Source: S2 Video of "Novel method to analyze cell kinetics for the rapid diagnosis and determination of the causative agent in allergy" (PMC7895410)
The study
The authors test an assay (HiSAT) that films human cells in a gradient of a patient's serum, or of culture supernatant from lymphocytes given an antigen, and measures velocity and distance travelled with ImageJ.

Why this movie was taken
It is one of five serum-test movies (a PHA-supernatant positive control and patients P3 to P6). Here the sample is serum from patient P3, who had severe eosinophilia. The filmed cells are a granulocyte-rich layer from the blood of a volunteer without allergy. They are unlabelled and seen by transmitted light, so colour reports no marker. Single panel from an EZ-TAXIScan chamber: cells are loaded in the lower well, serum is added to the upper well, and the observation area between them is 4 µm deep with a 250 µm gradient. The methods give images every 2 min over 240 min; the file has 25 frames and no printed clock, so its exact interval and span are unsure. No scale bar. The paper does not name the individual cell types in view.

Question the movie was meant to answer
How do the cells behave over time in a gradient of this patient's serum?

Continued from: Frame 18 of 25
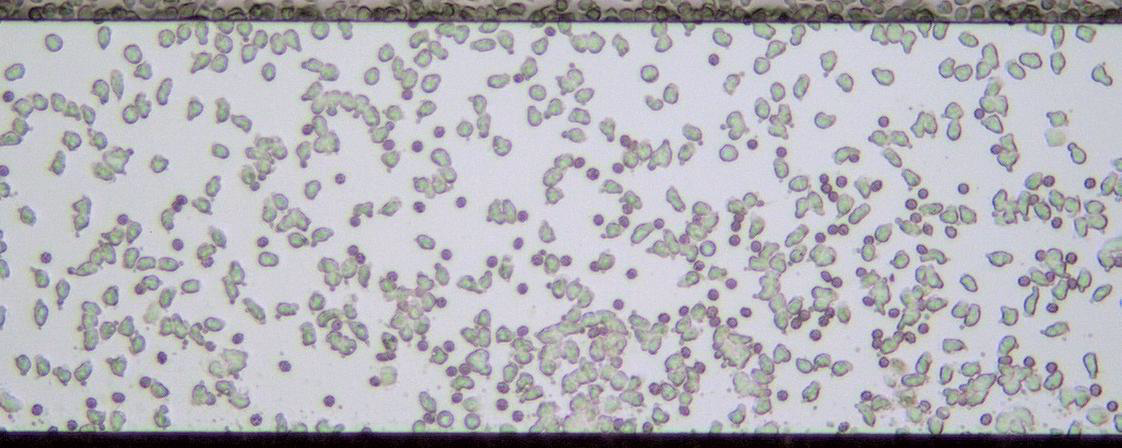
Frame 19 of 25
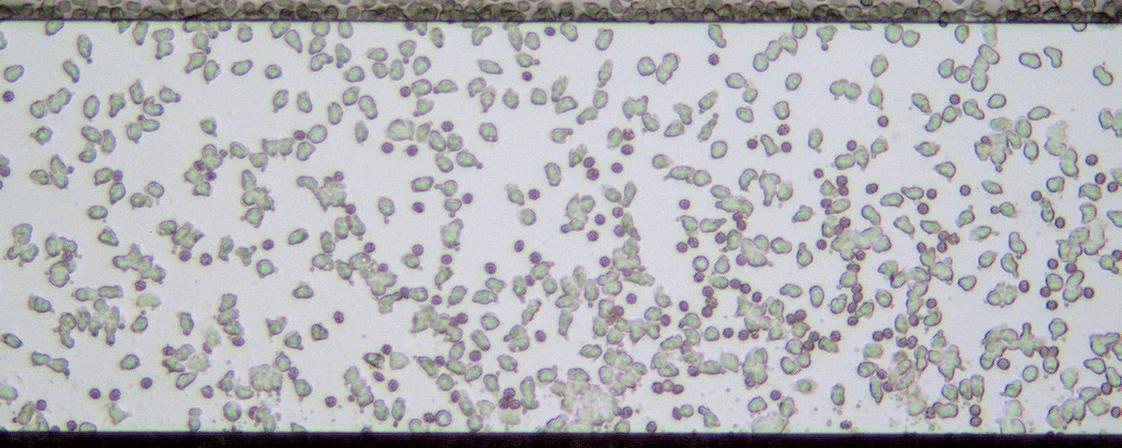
The granulocytes keep streaming toward the serum, and the crowd that left the loading-edge aggregate is dispersing. Its members now extend in looser groups to about mid-channel, leaving a grainy pale patch at the edge with few distinct cell outlines. The patch has stayed put while its neighbours left, so it is probably spent material, such as damaged cells, debris or platelets, rather than cells about to depart. Nothing is seen converging on it, which again argues against a swarm.

The knot that had closed around three red cells in frame 18 has already opened: two lie free close to where they were caught, beside the lone red cell that still has not moved. A second red cell, nearer the loading well, has likewise been freed almost in place. Each grip is brief, yet the pushes add up: nearly 30 red cells now lie in the serumward 40% of the channel, against about 17 at the start. Lone ones have not drifted, so granulocyte traffic, not flow, probably carried the others forward.

Single granulocytes show mixed polarity: many trail knobs toward the loading well, others sideways. A pale body in the loading-side half shifted only about 10 µm, fitting a damaged or poorly motile cell. The serum-end row stays packed.

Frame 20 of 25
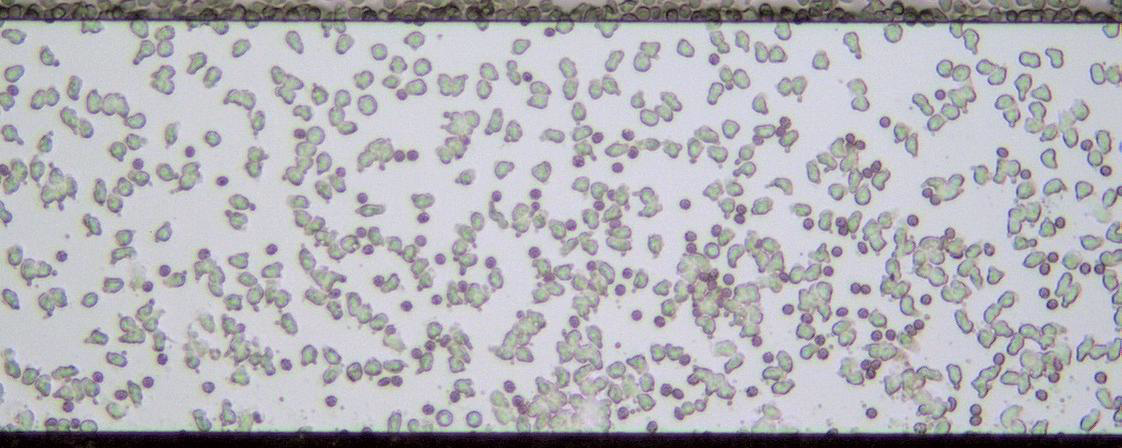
The granulocytes are still streaming toward the serum, while others gather again at the loading edge. A fresh crowd now covers and flanks the grainy patch there, leaving only a small pale remnant visible. These are probably newcomers from the well, so the patch lies on a busy entry route, though some attraction to damaged material cannot be excluded.

Just past it, granulocytes have closed around a line of loose red cells, heaping several into a large dark knot. By contrast, the lone mid-channel red cell again holds its place among passing traffic, so local capture continues without flow.

In the loading-side half, what is probably the same pale body has moved another 12 µm or so serumward and looks wedge-shaped, with a neighbouring red cell shifted similarly. It may therefore be a slow, flattened crawler rather than a dead cell, though being pushed would look alike.

Single cells keep mixed polarity, and the serum-end row remains packed, so there is no clear sign that migration is ending.

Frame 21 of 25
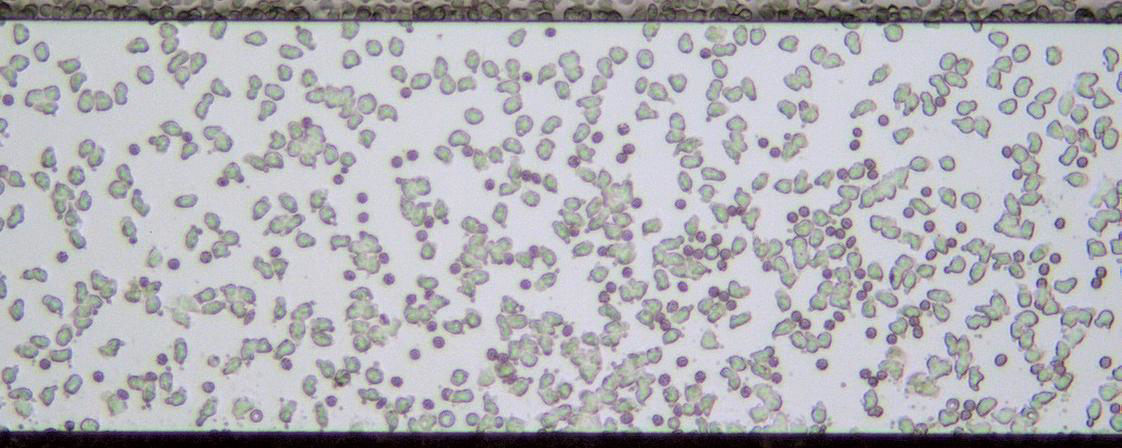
The granulocytes have moved out of the loading-edge crowd and toward the serum, again emptying that entry site. The cluster around the grainy patch has loosened into groups between the edge and mid-channel. The patch is no longer distinct at the edge, although pale material lies among the departing cells. I called it immobile spent material in frame 19, but it may include flattened cells or debris that the crowd moved.

The large dark knot of red cells has opened, and several now lie loose around regrouped granulocytes, so capture was again brief. An elongated granulocyte has left a mid-channel red cell that stayed in place, and red cells nearer the loading well also held still, which argues against flow.

Two pale bodies in the loading-side half have probably advanced another 13–16 µm while nearby red cells stayed put. This fits slow, flattened crawlers, though granulocytes could have pushed them. Near the serum, granulocytes are gathering inside the channel as well as beyond it: cells cover about a quarter of the last 50 µm, up from about 15% when the leaders arrived. Only about one in four single cells there shows a clear knob, so many have probably depolarized and slowed. In tissue, neutrophils in high attractant also desensitize their receptors and lose polarity (PMC9038224).

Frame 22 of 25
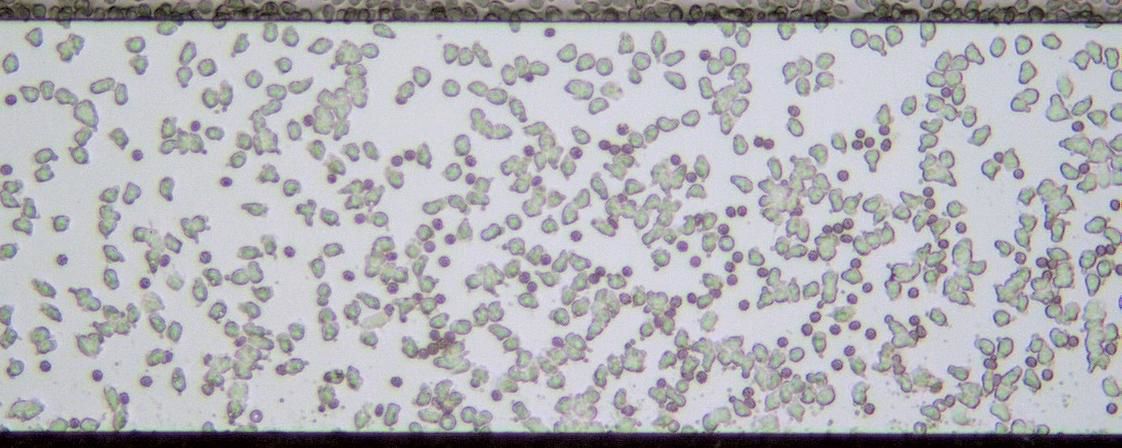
The granulocytes are still streaming toward the serum, and their traffic keeps sorting red cells into brief captures and releases. Just to the loading side of mid-channel, a touching pair of red cells has probably moved about 12 µm, mostly serumward, while another red cell roughly 14 µm away kept its exact place. Only a passing cell's push or pull, not flow, would act so selectively.

Elsewhere in the loading-side half, granulocytes have closed around loose red cells and heaped them into a new dark knot, while another crowd has moved off and left several scattered free. Closer to the serum, five red cells now lie as a loose, free group, with granulocytes just beyond them.

Mid-channel polarity stays mixed: some cells trail knobs toward the loading well, others sideways or serumward. Crowding probably deflects them, though a weakening gradient is possible this late. Granulocytes still occupy much of the loading edge and the serum-end row remains packed, so migration shows no clear end.

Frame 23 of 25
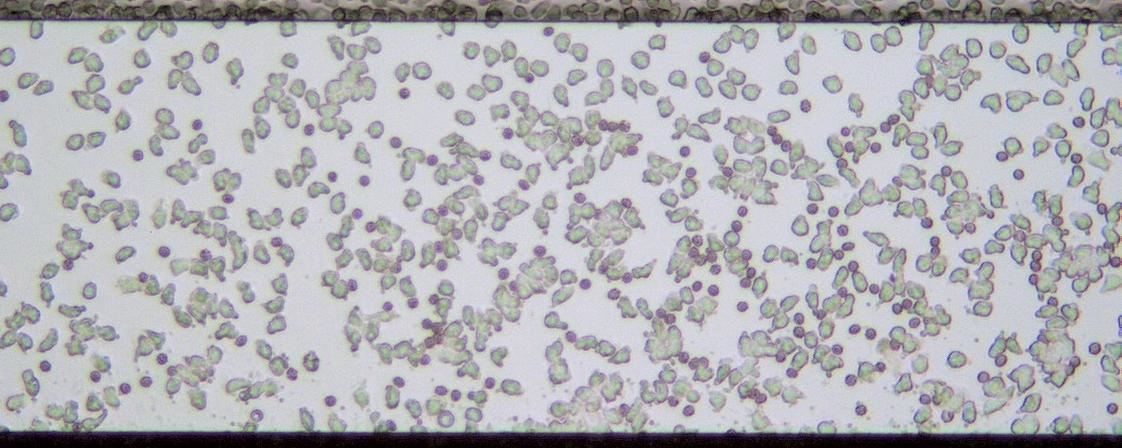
The granulocytes are still crawling toward the serum. Some have gathered at mid-channel into a rosette around a pale, flattened centre, with several knobs pointing outward. The spot held only a loose string of cells before. Outward tails mean those members have their fronts against each other, so they are probably jammed or briefly adherent; an attractive centre is possible, but cells are not visibly converging from afar.

About 75 µm from it, one smooth, round cell, larger than a red cell but no larger than the granulocytes, shifted only about 5 µm while its neighbours were replaced. What is probably the same cell can be followed since frame 8 and has stayed round throughout, creeping about 50 µm in all. It is probably a lymphocyte or a granulocyte that never polarized, so not every white cell here is responding.

Red cells again move selectively: one of a pair kept its exact place while its partner left, and the free group of five was scattered by passing granulocytes. The dark heap in the loading-side half stayed nearly in place, with more of its red cells exposed, so it was not hauled. The serum-end row remains packed and granulocytes still occupy parts of the loading edge, so migration continues.

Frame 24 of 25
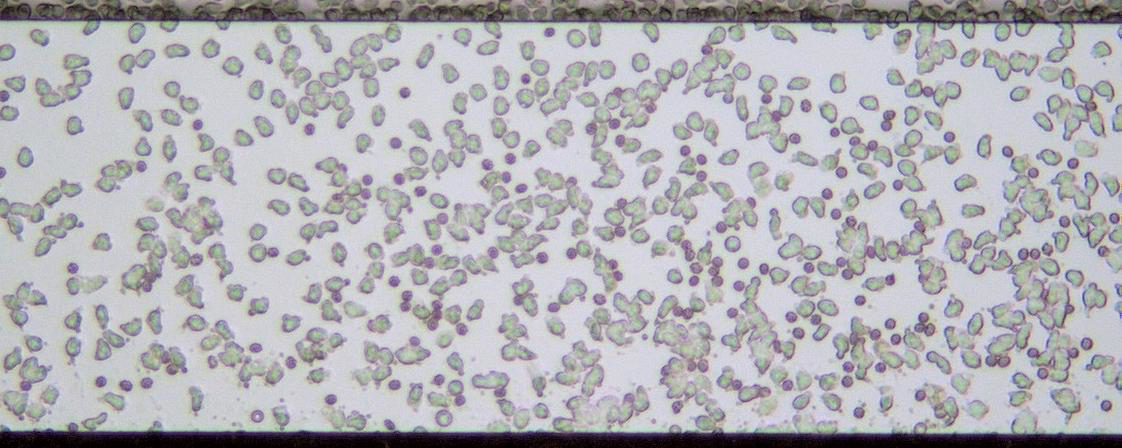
The granulocytes are still crawling toward the serum, and the mid-channel rosette has come apart. Only loosely grouped cells and red cells occupy its place, which favours a brief jam or weak adhesion over a lasting attractive centre.

The dark heap of red cells in the loading-side half has also opened. Several now lie free within a cell length or two of where they were trapped, so this was another release almost in place and not hauling. Isolated red cells nearer the serum have again scarcely moved, so flow still cannot explain the traffic.

Captures continue too: a broad crowd with pale, overlapping members has built up near the loading edge, probably newcomers mixing with cells already jammed there. Single-cell polarity remains mixed in the loading-side half, with some knobs pointing serumward or sideways. Even so, the group's recent displacement in that half still points toward the serum, so individual detours have not abolished the bias. Near the serum most cells are round and untailed and shift little, and they now cover about 30% of the last 50 µm. Chemotaxis there has probably stalled, while cells farther back still advance.

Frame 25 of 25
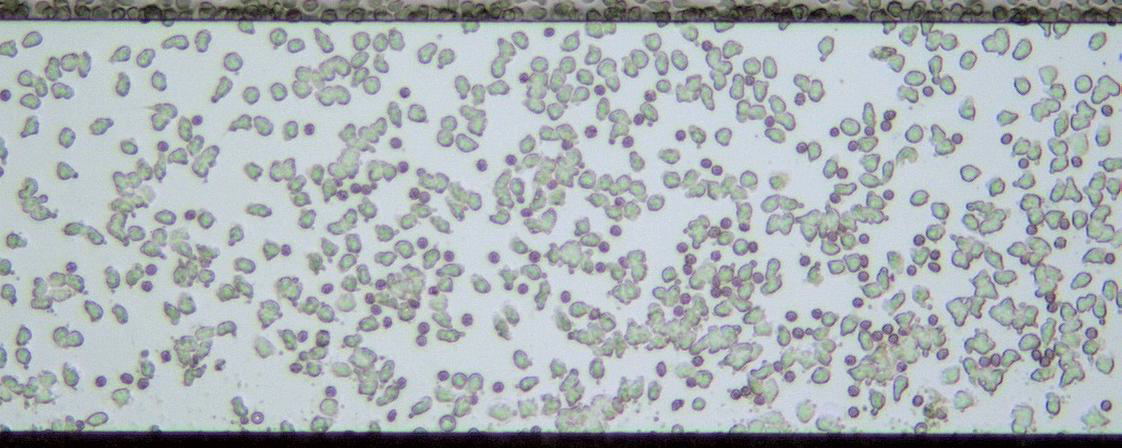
The granulocytes are still motile and changing places throughout the channel in this last frame, so their response long outlasts the first crossing. Around a trio of red cells in the loading-side half, two granulocytes have left and others have arrived, yet the trio itself barely moved, so bulk flow remains unlikely to the end. Just serumward, granulocytes have closed around other red cells in a new knot, and the crowd nearer the loading well has stretched into a looser band.

Some cells hardly respond. What is probably the same smooth, round cell as in frame 23 shifted only about 5 µm again, and a pale, ruffled one about 3 µm. The first may be a lymphocyte or unpolarized granulocyte, the second a flattened or damaged cell.

Overall, the early shared polarity and the packed serum-end row support chemotaxis toward something in P3's serum. Later the group still advanced toward the serum, but more slowly, while cells near the serum rounded up and stalled inside the channel. Their traffic also left about 37 red cells in the serumward 40% of the channel, roughly twice the starting number, although lone red cells did not drift. Flattening of the gradient, receptor desensitization and crowding could each explain the late slowing. This movie cannot identify the attractant or the responding granulocyte type.

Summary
Granulocytes from a non-allergic donor crawled from the loading well toward P3's serum, probably by assembling actin at a receptor-guided front and contracting a myosin-rich rear. Times assume 25 frames over 240 min; at 2-min intervals they would be one-fifth as long. At 0 min (frame 1) the cells crowded the loading edge. By 30 min (frame 4) they were advancing as a broad front at roughly 6 µm/min (about 30 µm/min at 2-min intervals), most single cells trailing a knob or tail. By 40 min (frame 5) the leaders had crossed, and by 50–70 min (frames 6–8) a packed row had formed beyond the serum-side edge. From 80 to 240 min granulocytes kept entering in patches, jamming into clusters, then dispersing. The group kept moving serumward, but its advance fell from nearly 60 to about 40 µm per frame. From about 160 min (frame 17) cells near the serum lost their tails, rounded up and gathered inside the channel. Red cells were caught and released, often nearly in place, yet repeated pushes roughly doubled their number in the serumward 40% of the channel. Isolated red cells that held position make bulk flow an unlikely driver.

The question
Largely answered. In this serum gradient, many granulocytes polarize, cross quickly, collect at the serum end and stay motile. Frames 4–6 show this best: a directed front, shared tails toward the loading well and accumulation beyond the edge, while isolated red cells barely move. This supports chemotaxis, although crowding may have helped the first wave spread. In frames 13–25 single-cell polarity is mixed, but pooled displacement in the loading-side half still points toward the serum, so the bias persists there; near the serum it has mostly stalled. In companion movies the first cells passed the serum edge later (about frame 10 with PHA supernatant, 11 with P4 serum, 6 with P5), and the PHA group advanced only about 20–30 µm per frame. P3's response is therefore the fastest of these, though its loading edge was also the most crowded and already advanced in frame 1. Absolute speed depends on the unsure frame interval. Without normal serum, the movies cannot show that the response is specific to P3's disease, or identify the attractant or responding cell type.

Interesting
1. Near the serum, the share of single granulocytes with a clear tail fell from about 60% (frames 8–14) to about 30% (frames 21–25), and cells there shifted less. The gradient may be flattening, or receptors may be desensitizing, as neutrophils do in high attractant (PMC9038224). Confident of the shape change, unsure of the cause. Test: track cells beside a fluorescent tracer, then renew the gradient or compare uniform serum.

2. Clusters repeatedly form and dissolve, often around red cells (frames 9–13, 20–25), and red cells are passed serumward in the process: about 17 lay in the serumward 40% at first, about 37 at the end. A similar grainy aggregate at the loading edge formed with P4 serum, so it is not special to P3. Weak adhesion or simple jamming could explain the cycle. Test: deplete red cells, lower granulocyte density and block β2 integrins, filming at short intervals.

3. Some white cells barely respond. One smooth round cell crept only about 50 µm from frame 8 to 25, about what the stream covered in one frame, and two others sat at the loading edge for most of the movie. They could be lymphocytes, unpolarized granulocytes or damaged cells. Confident they are slow; identity is a guess. Test: live CD16, Siglec-8 and CD3 labelling with a viability dye, which would also show whether neutrophils or eosinophils lead.

